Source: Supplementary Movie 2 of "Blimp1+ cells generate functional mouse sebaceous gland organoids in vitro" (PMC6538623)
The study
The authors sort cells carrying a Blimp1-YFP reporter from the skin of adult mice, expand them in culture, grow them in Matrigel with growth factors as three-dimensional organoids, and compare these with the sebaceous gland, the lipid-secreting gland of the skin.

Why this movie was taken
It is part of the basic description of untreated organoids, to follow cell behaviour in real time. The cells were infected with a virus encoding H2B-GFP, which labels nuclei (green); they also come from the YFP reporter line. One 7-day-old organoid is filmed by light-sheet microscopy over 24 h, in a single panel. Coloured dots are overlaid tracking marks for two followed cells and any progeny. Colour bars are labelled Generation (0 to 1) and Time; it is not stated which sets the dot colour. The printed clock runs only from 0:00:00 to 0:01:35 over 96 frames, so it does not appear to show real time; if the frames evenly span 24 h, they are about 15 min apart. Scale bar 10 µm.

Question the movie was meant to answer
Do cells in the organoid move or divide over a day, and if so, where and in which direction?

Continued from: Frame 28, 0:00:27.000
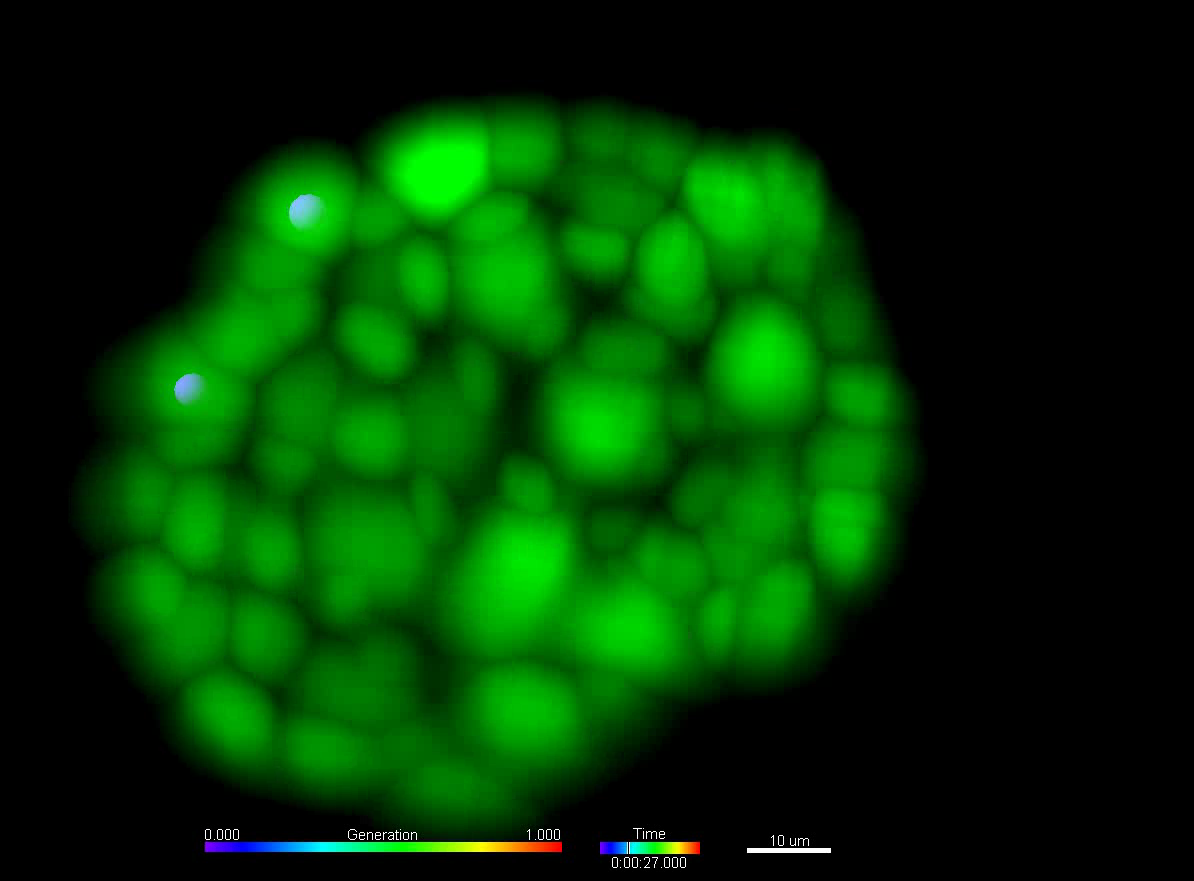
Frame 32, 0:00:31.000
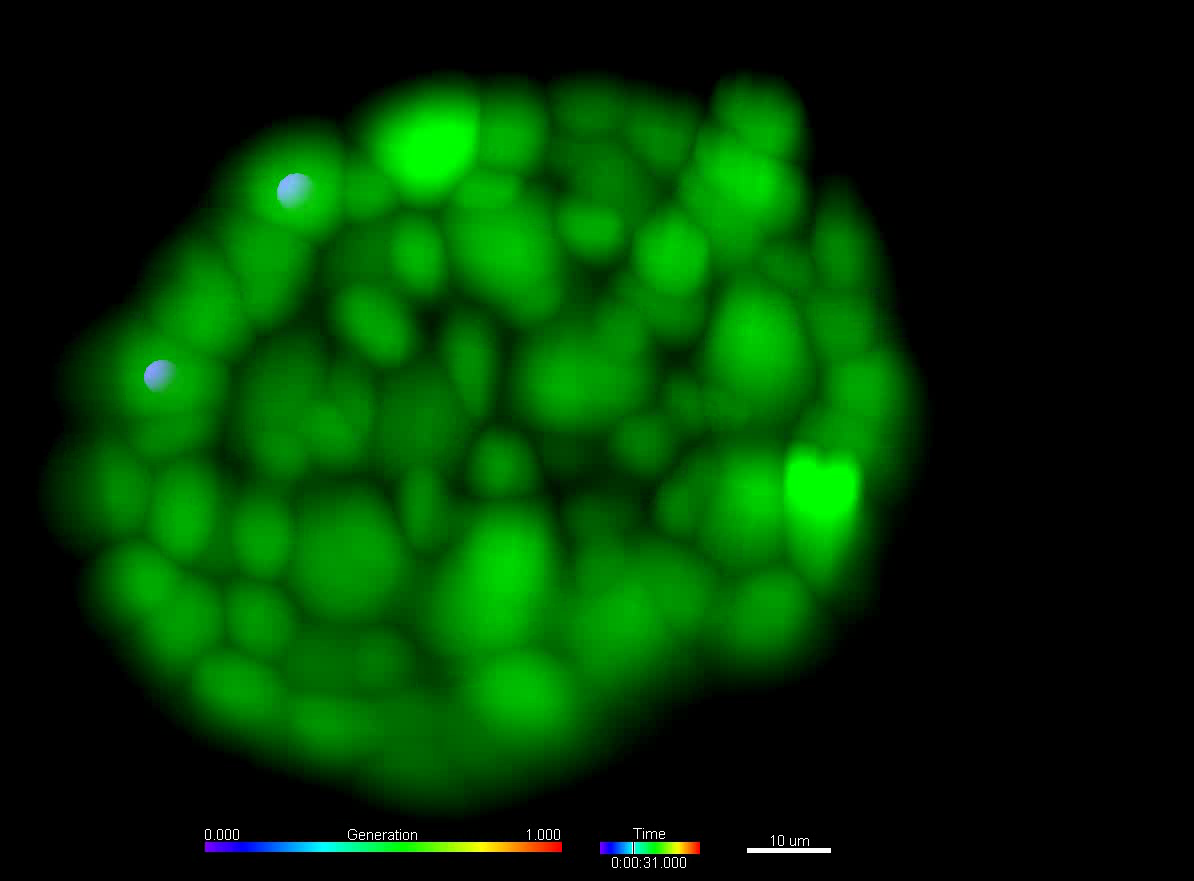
The organoid's far flank is now splitting into separately moving groups of cells, and its rim holds two weak division candidates. At the upper end of that flank, an outer nucleus narrows into a brighter spindle for two time steps, down to about 8 by 4 µm, then a rounder, dimmer nucleus protrudes past its neighbours as a cleft opens beside it. The narrow stage is the size and brightness of a metaphase plate, but I see no two matching chromatin sets, and the nucleus jumps several µm between steps. A cell squeezed outward or turning fits as well; extrusion is possible, but it stays attached.

Lower on the same rim, one nucleus becomes mottled, then intensely bright, and ends about 9 µm wide with a notched edge. Chromatin condensing for mitosis could explain this, but so could cell death or overlap, and its straight-cut edges make the shape unreliable.

Both tracked cells stay single in the outer layer, moving outward about 3 µm (upper) and 4 µm (lower). Core and base nuclei shift about 2 µm in part the same way, reversing the earlier drift, but the tracked pair also spreads from 25 to 27 µm apart, so the rim between them is probably stretching.

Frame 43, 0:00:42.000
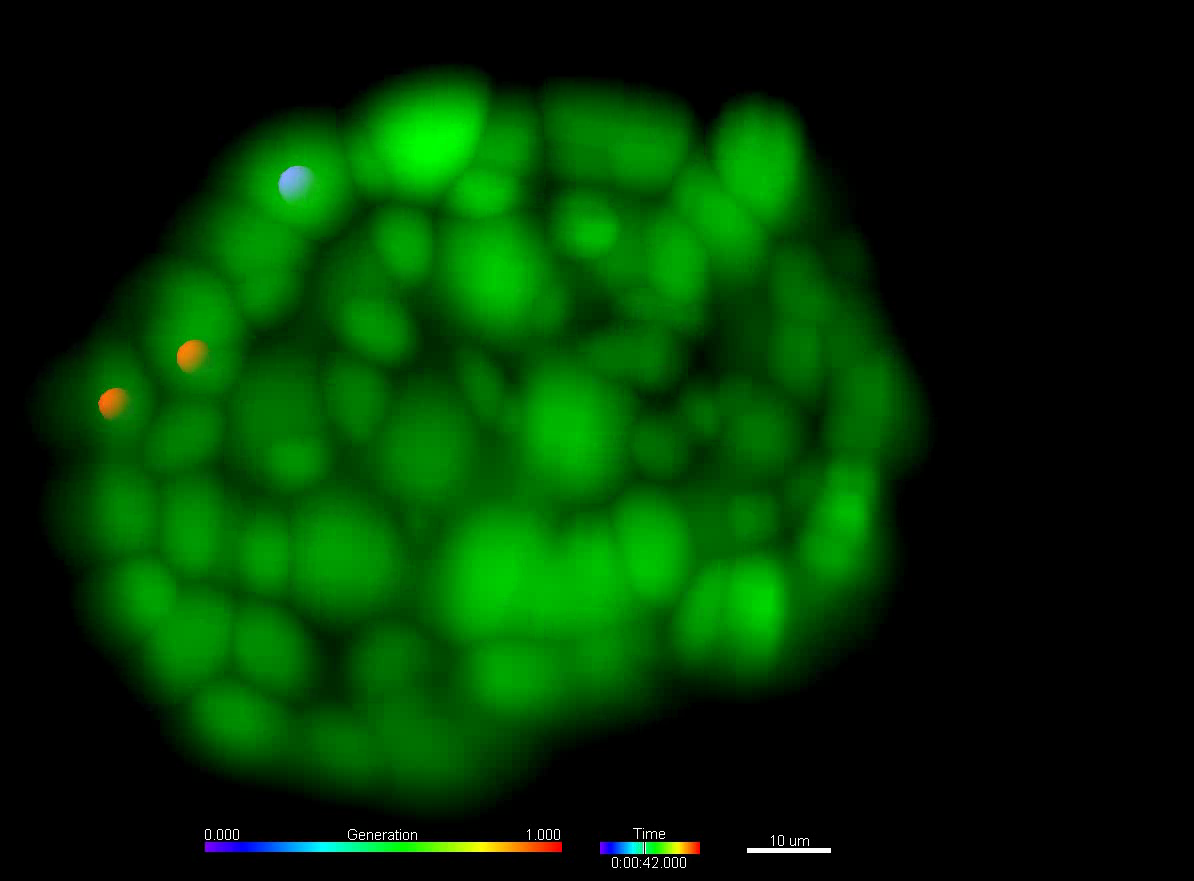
The organoid is proliferating: its lower tracked outer-layer cell divides. At clock 0:00:35 its roughly 8 µm nucleus has condensed into a brighter H2B-GFP bar about 9 by 4.5 µm, a metaphase plate seen edge-on. One step later (0:00:36) two compact chromatin sets, each about 7 by 4 µm, lie on either side of where the plate stood, at nearly a right angle to it. Plate and separation together make this a true mitosis, with anaphase over in one step (about 15 min). The marks change colour as they split, so colour appears to encode generation.

The division axis is oblique to the rim, roughly 30–50°. The daughters start about 19 µm apart, one bulging from the surface and the other beneath the outer layer, then close to about 11 µm within four steps, about an hour. The inner one moves back outward and settles just inside its sister, against the rim. Adhesion or pressure from neighbours probably draws them together. In embryonic mouse epidermis, obliquely dividing basal cells likewise reorient within an hour, into the layer if the upper daughter keeps basement-membrane contact (PMC6959978); that contact is not visible here. The upper tracked cell stays single and nearly still.

On the far rim, the notched bright nucleus breaks into several lobes, then two elongated nuclei lie along the edge. This fits a second division, but overlap remains possible.

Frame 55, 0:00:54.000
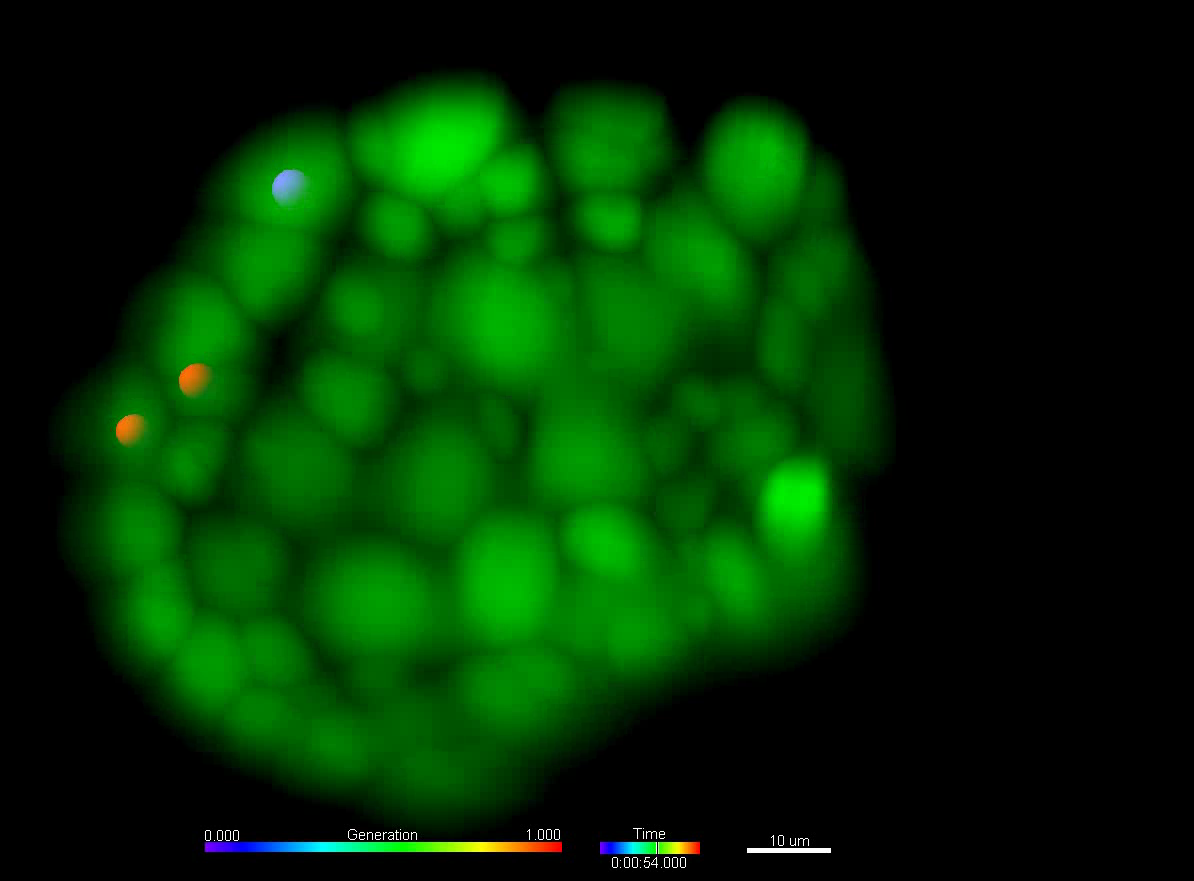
The new daughters stay together in the outer layer, so about 4.5 h after division neither has entered the interior. They separate slightly from 11 to 13 µm, then close to about 10 µm, while moving 3–4 µm toward the base together with neighbouring rim nuclei. The tissue is therefore probably carrying them along. The inner daughter stays on the rim side of a dark gap opening against the core, and the upper tracked cell is undivided and nearly still.

Many core nuclei shift about 3–7 µm toward the base while the bright rim nucleus beside the upper tracked cell hardly moves. Small nuclei come into view between them, consistent with shear or partial rotation.

The second division I proposed on the far rim is not supported: its nuclei do not persist as a stable pair, and the bright signal there flares, fades and flares again, as overlap or movement in depth could cause. The protruding cell remains attached, while a neighbouring rim nucleus rounds into a dome between widening clefts, suggesting local bulging rather than extrusion.

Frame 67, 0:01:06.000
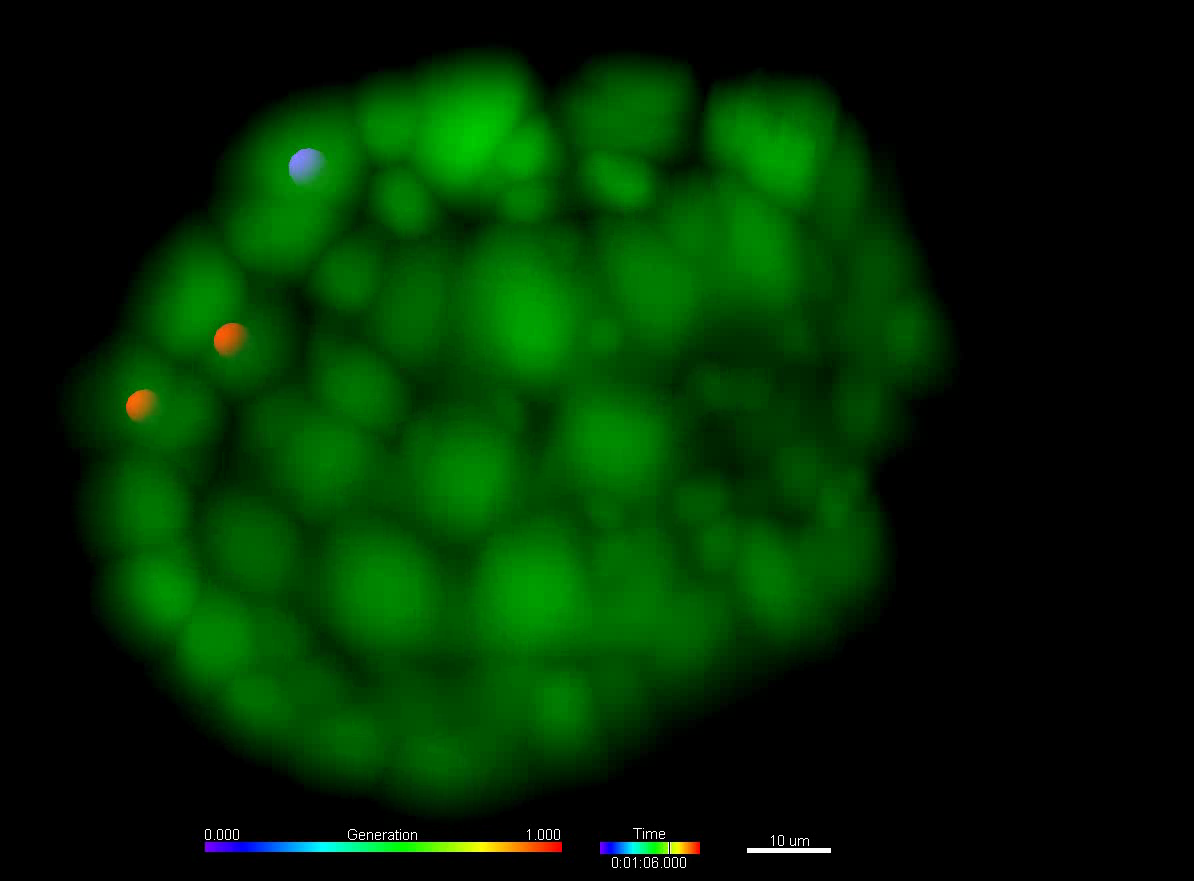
The two daughters begin to separate, and the inner one moves a little deeper. Their spacing grows from about 10 to 13 µm, mostly in the first two-thirds of the interval, then holds. The inner daughter moves about 6 µm, whereas its sister and the undivided upper tracked cell each move about 3 µm with the rim. Subtracting that shared drift leaves roughly 3 µm of inward movement into the gap beside the core, so a neighbouring rim nucleus now lies outside it. This revises my view that both daughters were staying in the outer layer. It is probably an early step toward a second-layer position, but crowding by that neighbour could do the same, and H2B-GFP does not report differentiation.

On the far flank, a bright nucleus about 12 µm across appears, fades and is lost without dividing, and the bright rim nucleus also dims away. Small, faint nuclei and dark space remain as this flank spreads outward by several µm. Sebocyte-like lysis is possible, but I see no fragmentation, and movement in depth fits equally well.

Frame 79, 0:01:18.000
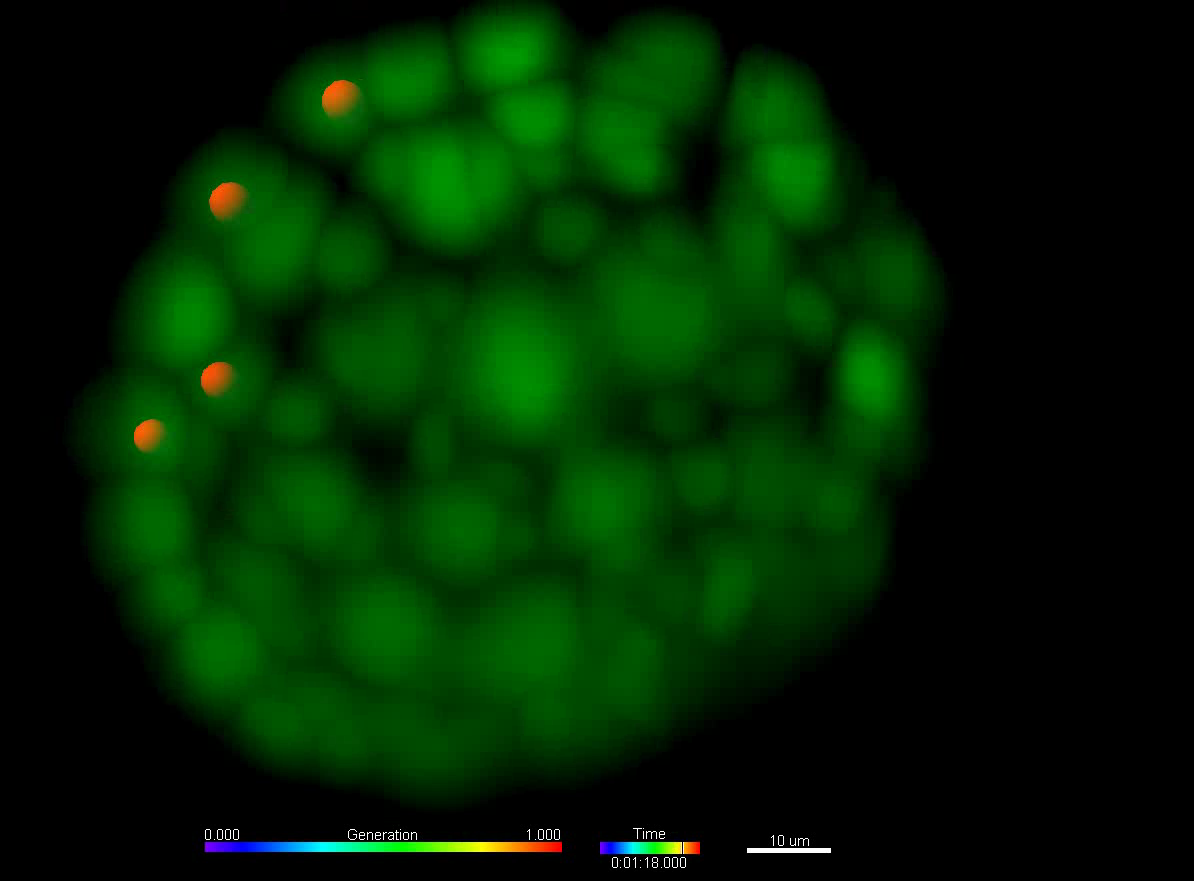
The organoid's upper tracked cell now divides too, so both followed outer-layer cells have proven proliferative. Its nucleus rounds up, then at clock 0:01:11 condenses into a bright H2B-GFP bar about 9 by 4.5 µm standing across the rim, a metaphase plate. At 0:01:12 the daughters lie about 22 µm apart, one jutting well beyond the surface, then draw in to about 18 µm. Their axis starts roughly 40° off the rim and lies along it within about an hour; both stay in the outer layer with a cleft between them. Adhesion and neighbour pressure probably realign them, so this division widens the rim over the roughly 1.5 h followed.

Their long-standing bright neighbour probably divides as well. It intensifies at 0:01:11, shrinks by 0:01:13 to a very bright oval about 9 by 5 µm, and one step later two equally bright, compact nuclei lie about 18 µm apart, one at the surface and one beneath the outer row. That would place a newborn cell inward, but neither nucleus is tracked and their axis is not square to the oval, so a bright cell arriving from another depth remains possible.

The first pair separates briefly to about 15 µm, then closes to about 11 µm, weakening my suggestion that the inner daughter was heading inward; it remains just inside the rim. The nearby rim pushes outward about 5 µm while core nuclei shift 5–7 µm toward the base.

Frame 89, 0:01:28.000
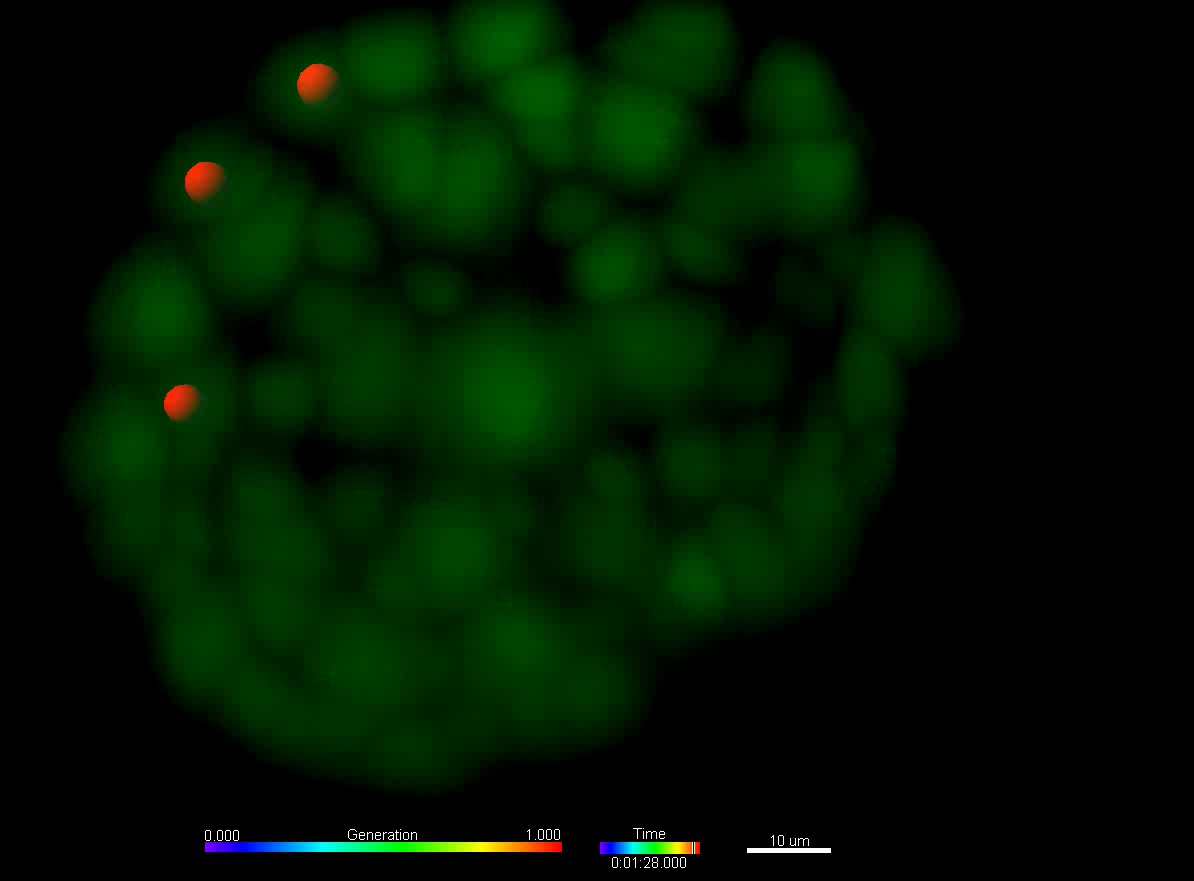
The organoid's newborn cells stay at its periphery: with no further tracked division, none of the followed daughters moves inward. The upper pair travels outward with the rim by about 3.5 µm, holding its spacing near 18 µm. The lower pair stays about 11 µm apart until one mark ends (clock 0:01:25 to 0:01:26). A nucleus remains near that place, so this is probably a lost track, not cell death. The remaining inner sister moves about 5 µm outward and toward the base, mostly at the end, further weakening inward commitment.

The core shifts about 3 µm toward the base, gaps open beneath the upper rim and small nuclei appear there, probably from other depths. A clustered nucleus below that rim resolves into two already-large neighbours, fitting overlap better than division. Far-flank nuclei still come and go as a cleft deepens near the base.

H2B-GFP dims throughout, probably from bleaching, which also exaggerates the dark gaps. The marks' slow shift in hue follows the fading nuclear signal blended into them, so it reports neither time nor a new generation.

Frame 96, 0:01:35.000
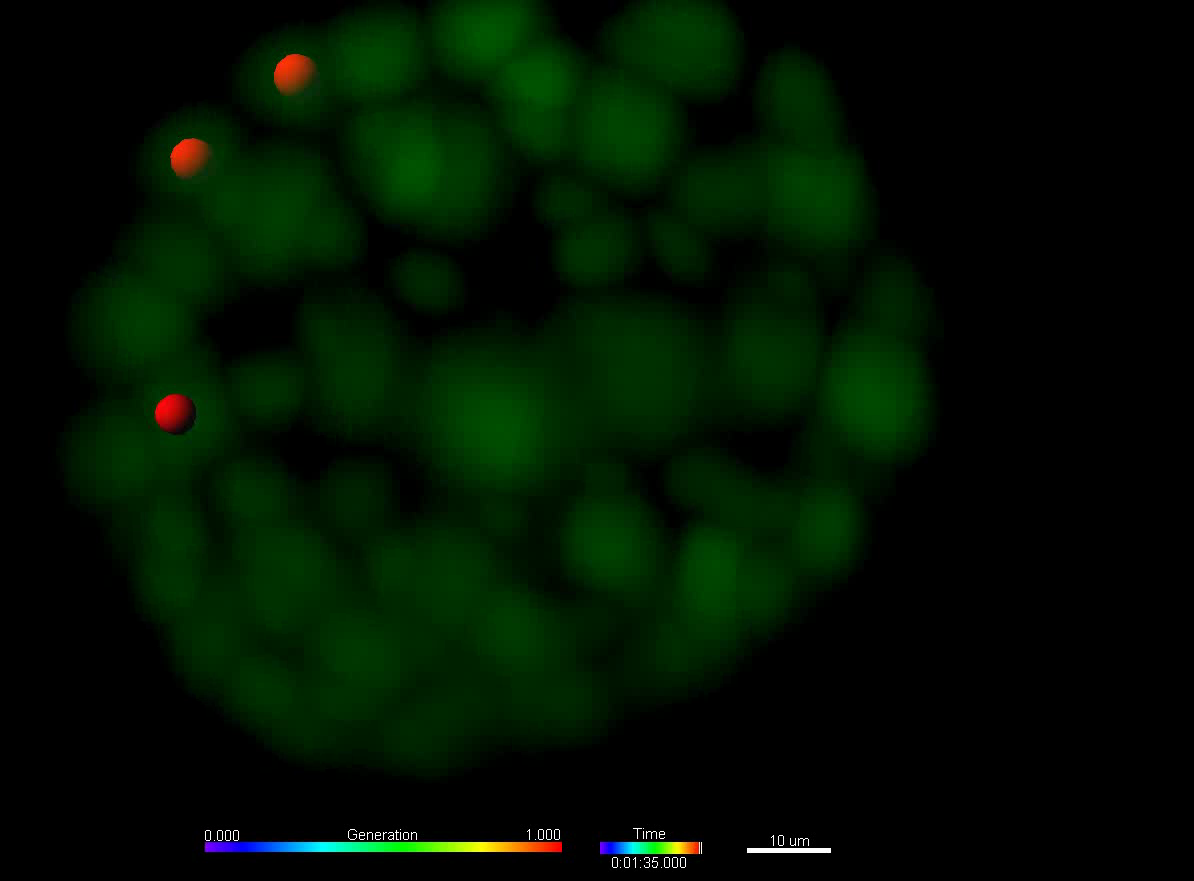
The movie ends with the organoid still rearranging and with both followed outer-layer cells having divided, but no followed daughter clearly entering the core. The upper sisters close from about 18 to 16 µm and remain at the surface roughly 6 h after division. The remaining lower daughter shifts under 2 µm and stays just inside the rim after about 15 h. Peripheral division resembles sebaceous basal proliferation, but inward movement may take longer, and two cells without a lipid marker cannot show differentiation.

The rim between the two families lengthens by about 4 µm as a nucleus becomes visible there. The central nucleus moves about 4 µm toward the base and dark spaces beneath the upper rim look wider, probably by tissue deformation, with cavities, cytoplasm or lipid all possible. Part of the widening is only dimming: when all nuclei briefly brighten, the dark share of the core falls by about half, then grows again as they fade. That recovery also means bleaching alone does not explain the loss of signal. The far-flank cleft fills in.

In the last two steps the lower mark loses the H2B-GFP signal blended over it, so this daughter may have shifted in depth; its nucleus shows no division.

